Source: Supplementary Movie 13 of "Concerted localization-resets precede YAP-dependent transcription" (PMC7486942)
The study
The authors tag the transcriptional regulator YAP and mark RNA from two of its target genes, ANKRD1 and AREG, at the native loci in human breast epithelial MCF10A cells, then film single cells to relate YAP location to transcription.

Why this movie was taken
It belongs to the mitosis experiments. Reporter cells carry 24 MS2 repeats in ANKRD1 or AREG and express MCP-mNeon with a nuclear localization signal, shown in gray. It gives a general nuclear signal and binds MS2 RNA, so a sharp bright spot in a nucleus marks a locus being transcribed. Cultures were synchronized at G1/S by double thymidine block and imaged for 24 h after release. Several examples follow one another, labelled "division 1", "division 3" and so on; the printed clock (min) appears to restart for each, with zero probably at cytokinesis. Purple circles probably mark detected spots. Which gene each example shows is not stated. Frame interval not given. Scale bar 10 µm.

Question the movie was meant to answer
Are the reporter genes transcribed around cell division, and if so when and in which cells?

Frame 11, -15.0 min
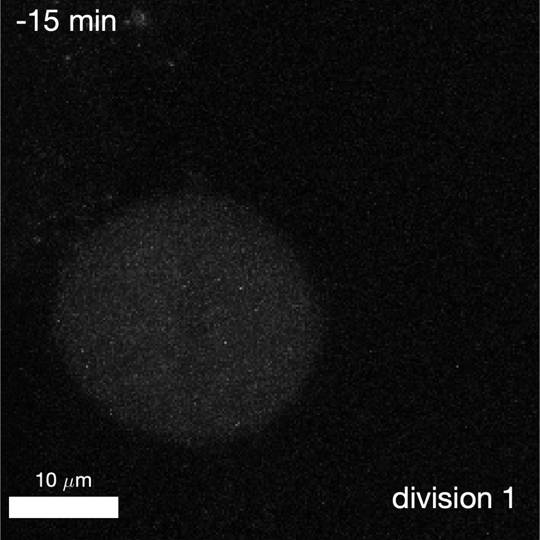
This MCF10A cell is in mitosis, and its tagged ANKRD1 locus, named by the opening title card, would not be expected to fire. MCP-mNeon carries a nuclear localization signal, so in interphase import concentrates it inside the nucleus and leaves a dimmer rim of cytoplasm. Here it evenly fills a smooth, round body about 22–24 µm across with no such rim and no inner nuclear boundary. The nuclear envelope has evidently broken down, releasing the protein through a rounded-up cell. Fifteen minutes before the probable cytokinesis, metaphase is likely, although chromosomes are unlabelled and I cannot stage it directly.

YAP has no DNA-binding domain of its own; it works mainly through TEAD factors at genes such as ANKRD1 and AREG. When a tagged allele is transcribed, each nascent RNA folds 24 MS2 hairpins that bind MCP, and several polymerases on one gene build a bright spot. In other cells, chromosome condensation and mitotic kinases remove most polymerase and transcription factors from chromatin, then daughters restart genes as nuclei reform. The experiment asks when these two targets resume, and whether both daughters do so.

For now the cell shows no sustained, circled spot. The few pinpoint specks also occur outside it, so most are probably noise, although dispersed MCP would also make a weak site harder to detect.

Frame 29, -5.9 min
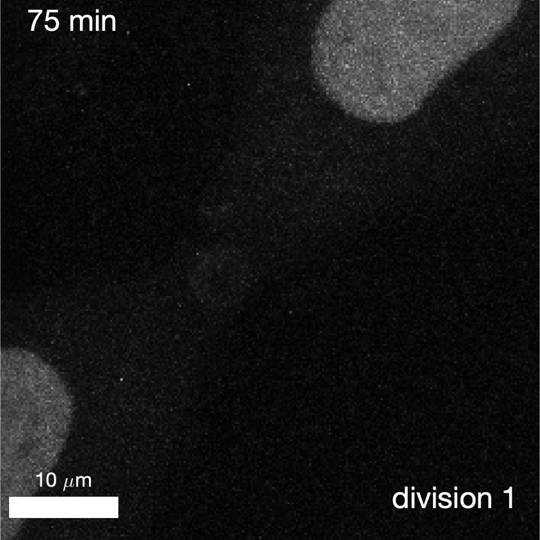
The mother has divided, both daughters have rebuilt import-competent nuclei, and ANKRD1 restarts in both by 45–50 min after clock zero before falling below detection again. A furrow already pinches her at -5 min and two cells stand apart at 0 min, with MCP-mNeon still dispersed, so zero lies at or just after cytokinesis. By 15 min a faint nuclear region stands out in each daughter and by 20–30 min both nuclei have sharp borders, brightening while the cytoplasm dims. The nuclear envelope has therefore resealed and importins are probably reloading the NLS-tagged protein.

The lower daughter's site appears at 45 min, is circled at 50, and stands out again at 60 and 65 min in a similar place, as expected for nascent RNA at one locus. Its sister's weaker site is circled at 50 and 55 min only. Restart therefore trails import by roughly 30 min here, and by 75 min neither nucleus shows a convincing site. The bursts may have ended, although both nuclei are by then partly out of view.

The daughters also spread and crawl apart, their nuclei going from roughly 30 to nearly 50 µm apart. Faint cytoplasm still stretches between them, with a small rounded swelling that may belong to an intercellular bridge, so abscission may be incomplete.

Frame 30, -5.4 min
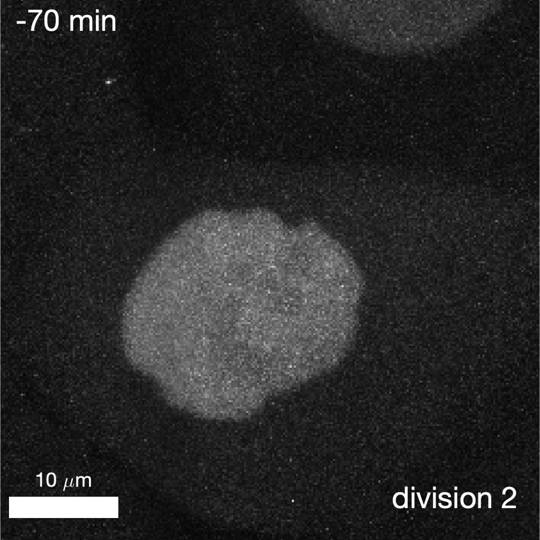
The movie has moved to a second mother cell, filmed 70 min before its probable cytokinesis, and this cell still has an intact interphase nucleus. MCP-mNeon fills the nucleus, with a sharp border against much dimmer cytoplasm, so the envelope is holding in what the importins bring through. At about 22 by 18 µm the nucleus is large, which fits a replicated genome in G2 after release from the G1/S block, although flattening would also broaden it.

The envelope is notched and lobed, perhaps from folding or microtubules pressing on it as mitosis nears. Dim interior patches are probably nucleoli, which exclude MCP; early chromatin condensation is possible.

No circled spot marks a firing locus, though ANKRD1 could be between bursts. The brightest speck lies outside the nucleus, so it is not a transcription site there.

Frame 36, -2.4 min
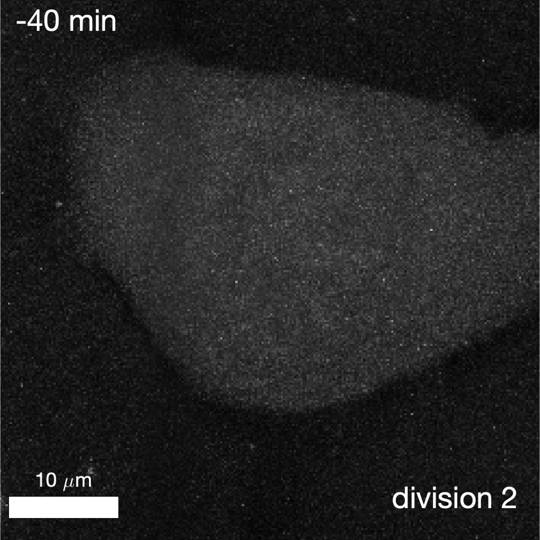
This mother cell enters mitosis: its nuclear envelope fails between -45 and -40 min on the printed clock, and MCP-mNeon escapes from the nucleus to fill the whole cell. The nuclear border vanishes within one 5-min step, and the signal dims as the protein is diluted into the larger cell volume. Just before, one side of the envelope folds into a deep cleft. In other cells, dynein on centrosomal microtubules pulls such folds before the envelope tears, probably the case here. The cell margins draw inward, but the cell is still angular, so breakdown precedes full rounding.

A reporter locus probably fired in late G2. A faint circled spot holds a similar place in the nucleus at -65 and -60 min, then is no longer marked from -55 min, at least 10 min before breakdown. Prophase condensation could have silenced the gene, but an ordinary burst ending would look the same, and the spot barely exceeds the noise. After breakdown, dispersed MCP shows no marked site.

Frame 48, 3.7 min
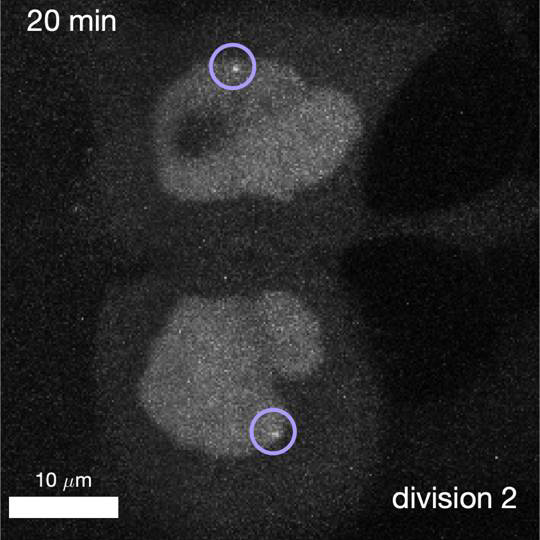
Both daughters have switched ANKRD1 back on within about 15 min of clock zero, almost as soon as their nuclei can import protein. At 15 min a spot of nascent MS2 RNA stands in each nucleus, circled only in the lower daughter, and at 20 min both are clear and circled. Neither shows at 10 min, when MCP-mNeon was only beginning to concentrate, so weak import could have hidden an earlier start.

The mother first draws in and rounds up, leaving thin retraction fibres. By -10 min she is elongated, with a dim band clearest toward one pole, probably anaphase chromosomes excluding MCP. By -5 min a furrow has pinched her into two cells, so clock zero falls after furrowing, and by 5 min a faintly brighter crescent in the upper daughter suggests that import has begun. The new nuclei are lobed, one with a dim hole, perhaps because chromosomes reassembled around a spindle pole.

Both spots lie on the nuclear side away from the division plane, as sister copies of one locus might. Near-synchronous firing suggests a shared mitotic-exit cue, perhaps YAP-TEAD returning to chromatin. This is much sooner than in the first ANKRD1 family, so onset varies between families for one gene, or weak early sites were missed there.

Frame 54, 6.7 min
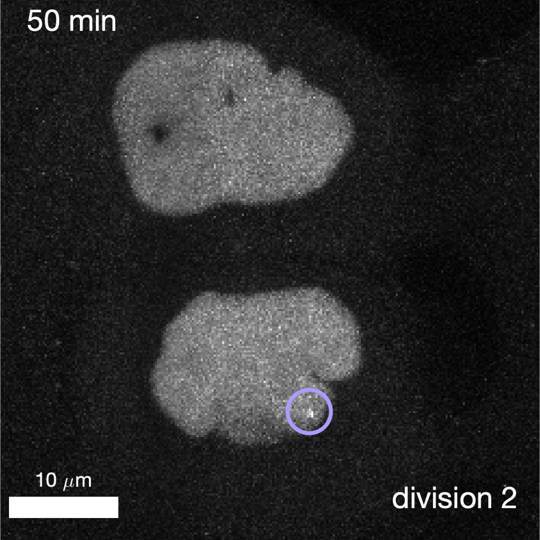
The lower daughter keeps its ANKRD1 locus active through early G1, while its sister's falls toward the detection limit. The lower spot persists from 15 to 50 min, visible even at 25 min when uncircled, and stays beside the same nuclear cleft, as expected for RNA held at a chromatin site. Polymerases usually cross a gene of roughly 10 kb within several minutes, so 35 min of signal probably means repeated initiation. The upper spot is marked through 35 min, lost at 40, faintly marked at 45 and lost again at 50. The sisters thus restarted together but did not stay matched, perhaps through independent bursting, though rising nuclear MCP-mNeon background or focus could hide a weak site.

Import continues: both nuclei brighten and broaden while cytoplasm dims. The upper nucleus's hole narrows quickly until about 40 min and then holds its size. Part of it may be a gap left by chromosome reassembly that closes as the nucleus expands, but what remains could equally be an envelope fold or a nucleolus.

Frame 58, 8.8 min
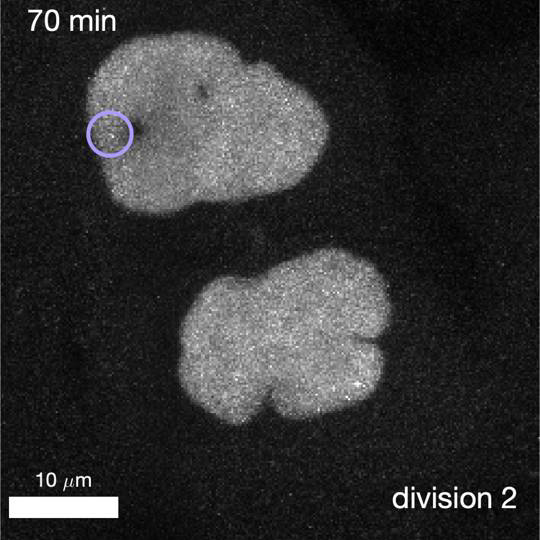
The lower daughter's ANKRD1 locus appears to pause and then fire again, so early G1 transcription here looks like bursts rather than one continuous reactivation. Its spot is clear at 50 min, at best a trace at 55, absent at 60, then bright again at 65 and still visible at 70, though uncircled. It returns in the same lobe beside the cleft, as expected for RNA at one chromatin site. In other cells, promoters switch between active and inactive states over minutes, and YAP-TEAD can change how often that happens. However, this nucleus also turns and moves 3–4 µm, so the site may simply have left focus.

The upper daughter's circled spot at 70 min is probably not its earlier locus firing again. It lies near a different part of the nuclear edge, about 9 µm from the earlier site within a nucleus that has hardly turned, and it barely exceeds the background in a single frame. It could be a second tagged allele, but a false detection is at least as likely.

The upper nucleus's hole hardly changes from 50 to 65 min, so it is a lasting structure at this stage, and its origin remains open.

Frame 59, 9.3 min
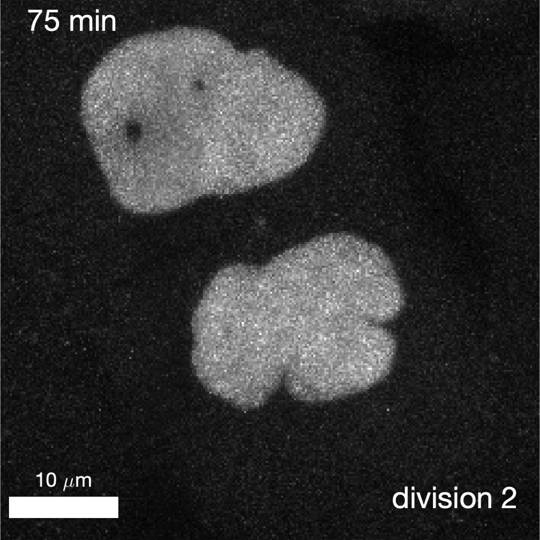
Neither daughter shows a convincing active ANKRD1 locus at 75 min, so the lower daughter's renewed firing has apparently stopped or dropped below detection. The spot seen beside its nuclear cleft at 70 min is not distinct in the same lobe now, although the surrounding lobe stays bright. If the burst truly ended, promoter initiation probably slowed several minutes earlier, and the last tagged RNAs have since finished and left the locus. The whole nucleus has also moved about 2 µm, so the site may have slipped out of focus. The upper daughter's weak spot is no longer marked, so its single appearance at 70 min remains doubtful.

Both nuclei retain MCP-mNeon, so reporter loss does not explain the missing spots. In the upper nucleus the larger hole is about as dark and as wide as it has been since 40 min, beside a second small one. A gap still closing after mitosis should have gone on shrinking, so a lasting envelope fold or a nucleolus is at least as likely.

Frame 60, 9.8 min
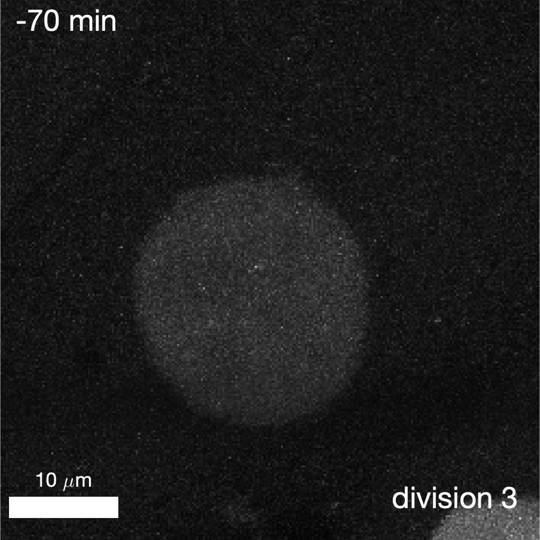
The movie now follows a third mother cell, and 70 min before probable cytokinesis she is still in interphase, with an intact nucleus and no marked ANKRD1 activity. MCP-mNeon fills a smooth, round nucleus about 21 by 23 µm and drops sharply to a dim, even surround of less than half its brightness, which is her broad, flat cytoplasm. The envelope is therefore still holding the imported protein, and the large size fits a replicated genome in G2 after release from the G1/S block.

The nucleus is much dimmer than the neighbouring one at the frame edge. Dilution by envelope breakdown need not explain that, because cells probably differ in how much MCP-mNeon they express or in how well they sit in focus. Little reporter would also make a weak site hard to see.

A small bright cluster near the centre is uncircled and resembles specks outside the nucleus, so I would not call it a transcription site. ANKRD1 may be between bursts or simply below detection.

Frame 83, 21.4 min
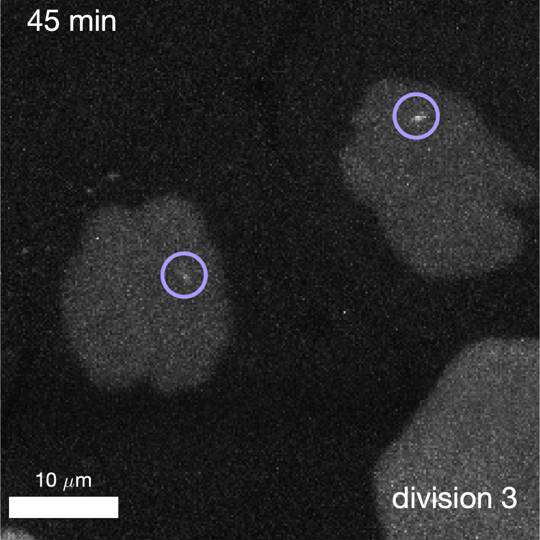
Both daughters have reactivated ANKRD1 early in G1, so paired restart now appears in this division as well. A weak uncircled spot stands in each nucleus by 30 min, and by 40 and 45 min both are circled, clearly in the right daughter and barely above background in the left. At 25 min neither was convincing, although MCP-mNeon was already concentrating in both lobed nuclei. Restart therefore probably trails nuclear import by 10–15 min here, a little more than in division 2, though weaker loading could have hidden early RNA. The unequal spots suggest shared timing but independent burst strength, or different focus. The left spot faces its sister, so a shared position away from the division plane does not generalise.

The mother's nucleus stays sharp until -50 min, leaks at -45 and is gone by -40, when its protein has spread through a much larger cell. She is still pointed at -30 and rounded by -20 to -15 min, with a faint dim line across her that may be the metaphase plate. She furrows at -10 and is two cells by -5. Envelope breakdown thus fits the second mother's timing, and mitosis is not prolonged.

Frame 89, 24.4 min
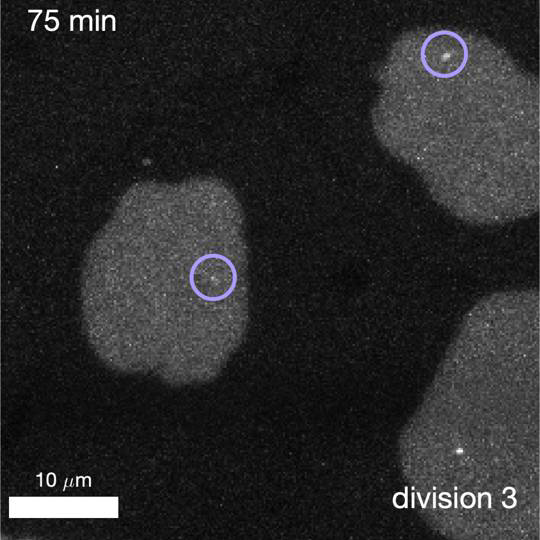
Both daughters keep the reporter locus active from 45 to 75 min, so this early-G1 restart is sustained rather than a single short pulse. A circled spot is present in each nucleus at every 5-min step and travels with it, even as the right daughter's nucleus shifts about 6 µm, as expected for RNA held at one chromatin site. Repeated initiation, perhaps driven by YAP-TEAD, probably keeps replacing finished transcripts. The right spot stays clearly stronger, which favours a lasting difference in output between sisters over one badly timed frame, although a persistent focus difference could mimic it. The left spot's recurrence in one place makes that weak site more believable.

MCP-mNeon keeps accumulating, brightening both nuclei.

A neighbouring interphase nucleus also develops a persistent, uncircled spot, strongest by 75 min. If it too is a reporter locus, firing is not unique to cells leaving mitosis, and the circles probably mark only the tracked family, so a missing circle there says nothing about activity.

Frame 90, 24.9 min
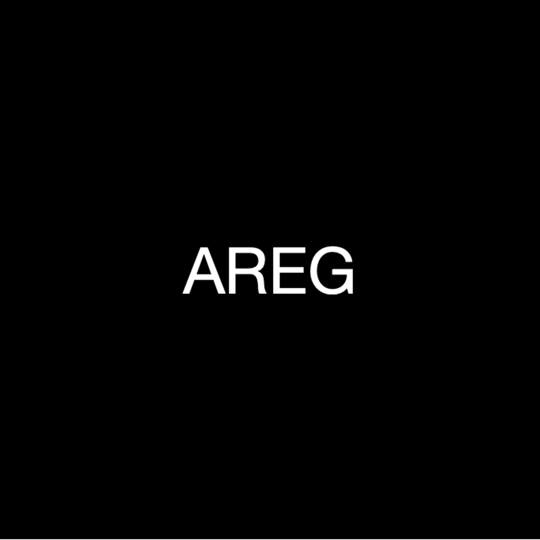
No cells are shown at this moment. A title card reading AREG opens a second set of divisions, so the first three families, introduced by an ANKRD1 card, carried the tagged ANKRD1 locus. Their restarts, at about 15 min in division 2, 30 min in division 3 and 45–50 min in division 1, are therefore variation within one gene. All six ANKRD1 daughters fired early in G1, and sisters began within about 5 min of each other, so the family differs more than the sisters do. Uneven MCP-mNeon loading or focus could add to that spread.

AREG encodes amphiregulin, an EGFR ligand that can promote epithelial growth, and it too is a YAP-TEAD target. The comparison is therefore useful. If AREG also restarts in both daughters early in G1, a shared cue such as YAP returning to chromatin becomes more likely. Different timing would point to promoter-specific control.

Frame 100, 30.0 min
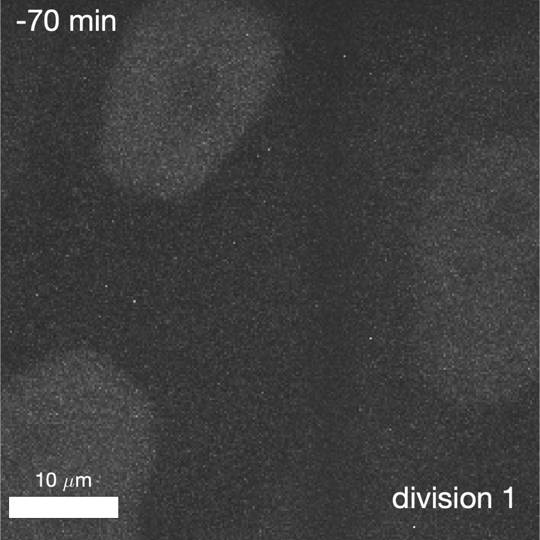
The AREG series has begun, and at 70 min before probable cytokinesis its cells are still in interphase, with no locus marked as firing. The division count has restarted after the title card, as expected for the switch of gene. MCP-mNeon is concentrated in three nuclei, so their envelopes are probably intact, and a dim patch in the upper one may be a nucleolus.

I cannot yet tell which cell will divide. The right-hand body, about 24 µm long, matches the earlier G2 nuclei in size, but it is dim and soft-edged. A dim patch inside it, probably a nucleolus, favours an out-of-focus nucleus over a cell whose envelope has broken down.

The nuclei stand only slightly above their cytoplasm, so these cells probably express little MCP-mNeon or lie out of focus. Weak AREG sites could therefore be missed. Single-pixel specks lie both inside and outside nuclei, so they are probably noise. AREG could also simply be between bursts.

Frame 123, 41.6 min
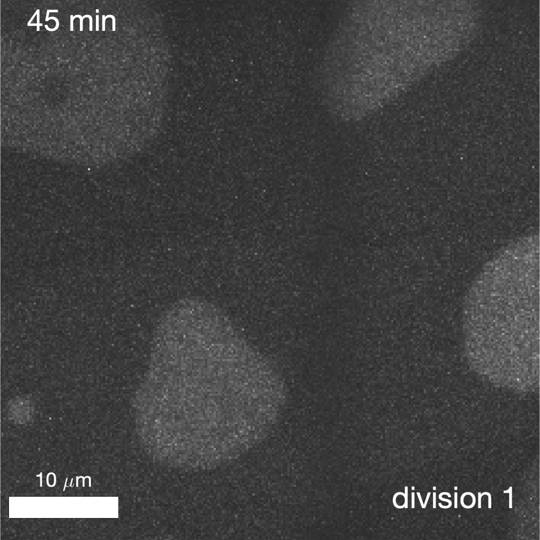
This AREG family has passed through mitosis, and both daughters have rebuilt import-competent nuclei, but neither shows a marked AREG site by 45 min. The mother is the lower-left cell: her nucleus is intact at -40 min, leaking at -35 and gone by -30, when faint MCP-mNeon fills the cell. She stays broad and dim through mitosis, but by -5 min she has drawn in sharply and two daughters lie on either side of a cleft, with gaps opened at its ends. Two compact nuclei emerge weakly by 20 min and are brighter and sharper at 45 min, about 35 µm apart, as import outpaces dilution.

The missing spots could mean that AREG restarts later here than ANKRD1 did in divisions 2 and 3. However, these nuclei are dim and the upper one is partly out of view, so weak transcription could be missed.

The brighter bilobed nucleus crossing the field stays intact through this mitosis, so it belongs to a bystander.

A round body about 2 µm wide strengthens alongside the daughters; it might be a micronucleus, or part of another cell entering focus.

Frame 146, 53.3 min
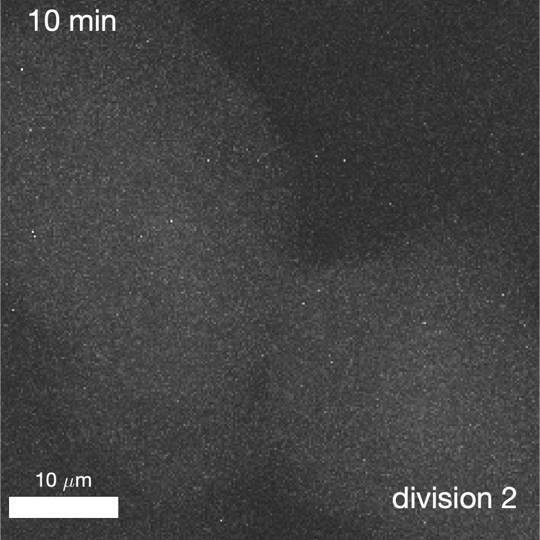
AREG restarts in early G1 in at least one cell of the first AREG family. At 65 and 70 min a clear circled spot of nascent RNA marks the lower daughter's nucleus, which had no convincing site from 45 to 60 min and none again at 75. That is later than the ANKRD1 restarts, but dim signal could have hidden an earlier start. The other daughter, partly out of view, shows none. The small round body brightens and moves roughly with this nucleus, favouring a micronucleus that imports MCP-mNeon.

The next AREG mother fires in late G2. A weak site holds its place beside a dim, probably nucleolar patch from -65 to -45 min and is gone at -40, while her nucleus is still intact; by -35 min the envelope has failed and MCP-mNeon is dispersed. AREG thus stays active until 5–10 min before breakdown. Its loss before the protein disperses fits prophase condensation silencing the gene, although a burst ending would look the same.

At -10 min she is still angular, with a thin process, probably a retraction tail. By -5 min a cleft separates two daughters. Faint, diffuse brightening in each at 10 min may be early nuclear import, but no nuclear border or marked AREG site is visible.

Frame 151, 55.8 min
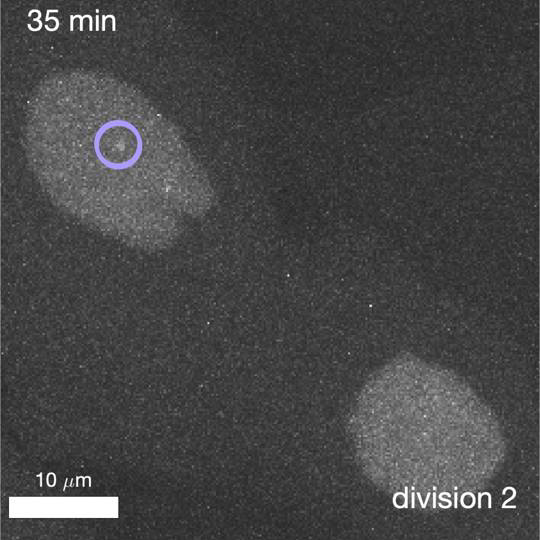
AREG restarts in the upper daughter of this second AREG family by 35 min, about 20 min after its nucleus begins refilling. A small circled spot, probably nascent MS2 RNA, marks its nucleus, and a second, fainter and uncircled one lies about 6 µm away beside the nuclear notch. Both are weak, so they need to recur; if real, two tagged alleles may have restarted together.

Faint nuclei stand out by 15 min, supporting early import in the diffuse brightening at 10 min, and the lower daughter refills slightly ahead of its sister. Both borders are sharp by 25–30 min as cytoplasm dims. The upper nucleus widens from about 8 to 13 µm, probably through chromatin decondensation, import and cell flattening, while the nuclei separate from about 29 to 38 µm.

With no marked site at 25 or 30 min despite this loading, AREG probably restarts after import rather than with it. Yet 35 min falls between the ANKRD1 restarts at about 15 and 45–50 min, so a consistently later AREG restart looks less likely. The sister, though better loaded, shows no site, so a shared exit cue alone does not fix each locus's timing.

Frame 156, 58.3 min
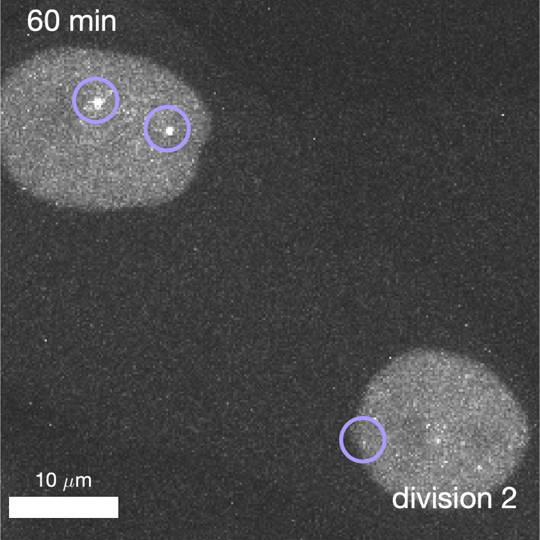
AREG is now firing in both daughters, strongly in the upper one, and each nucleus has two active sites, most likely two tagged alleles, because G1 loci have not yet replicated into sister copies. The upper daughter's faint 35-min spots both recur, so that restart was real. The first brightens until 55 min, as new polymerases probably start faster than finished RNAs leave. The second, 6–7 µm away, is faint at 40 and 50 min, missing at 45 and 55, then bright at 60. The two thus began together in one nucleus with one pool of YAP but did not stay matched, which favours bursting at each allele.

The lower daughter starts about 15 min later: two sites appear at 50 min, strengthen at 55, then are weaker at 60. That suggests output falling after a short burst, although both could have left focus. The circled spot at its nuclear edge at 60 min is doubtful.

Scattered specks inside both nuclei at 60 min may be released RNAs. The upper nucleus's notch also smooths away as import and nuclear expansion continue.

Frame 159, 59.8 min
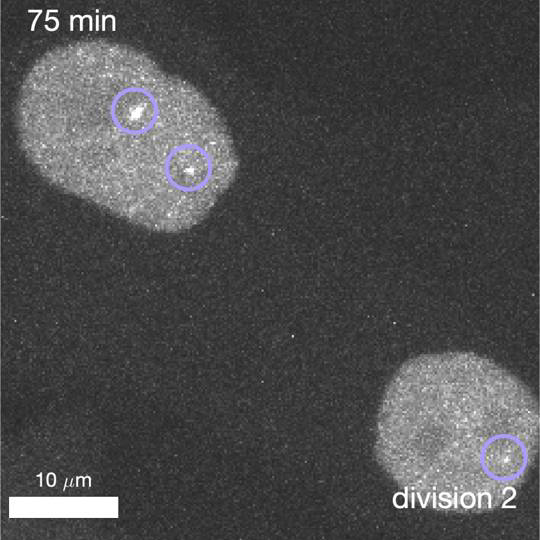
Both daughters keep AREG active to 75 min, with each allele's output rising and falling on its own schedule. The upper daughter's first site dims slightly at 65 min, then becomes large and elongated by 75 min, suggesting many nascent RNAs stretched along or clustered around one gene. Its partner weakens from 60 to 70 min, when it is still visible though uncircled, then recovers. The pair turns by roughly 25–30° with the nucleus yet stays about 7 µm apart, as expected for RNA held on two chromatin sites rather than drifting.

The lower daughter's central site flares at 65 min and is indistinct afterward; another, about 5 µm nearer the nuclear edge, is bright at 70 and weaker by 75 min. These positions roughly match its two faint spots at 60 min, so the alleles are probably alternating, although nuclear rotation or focus could contribute. Its earlier fading was therefore not the end of transcription, and the circled edge spot, which never recurs, was probably a false detection.

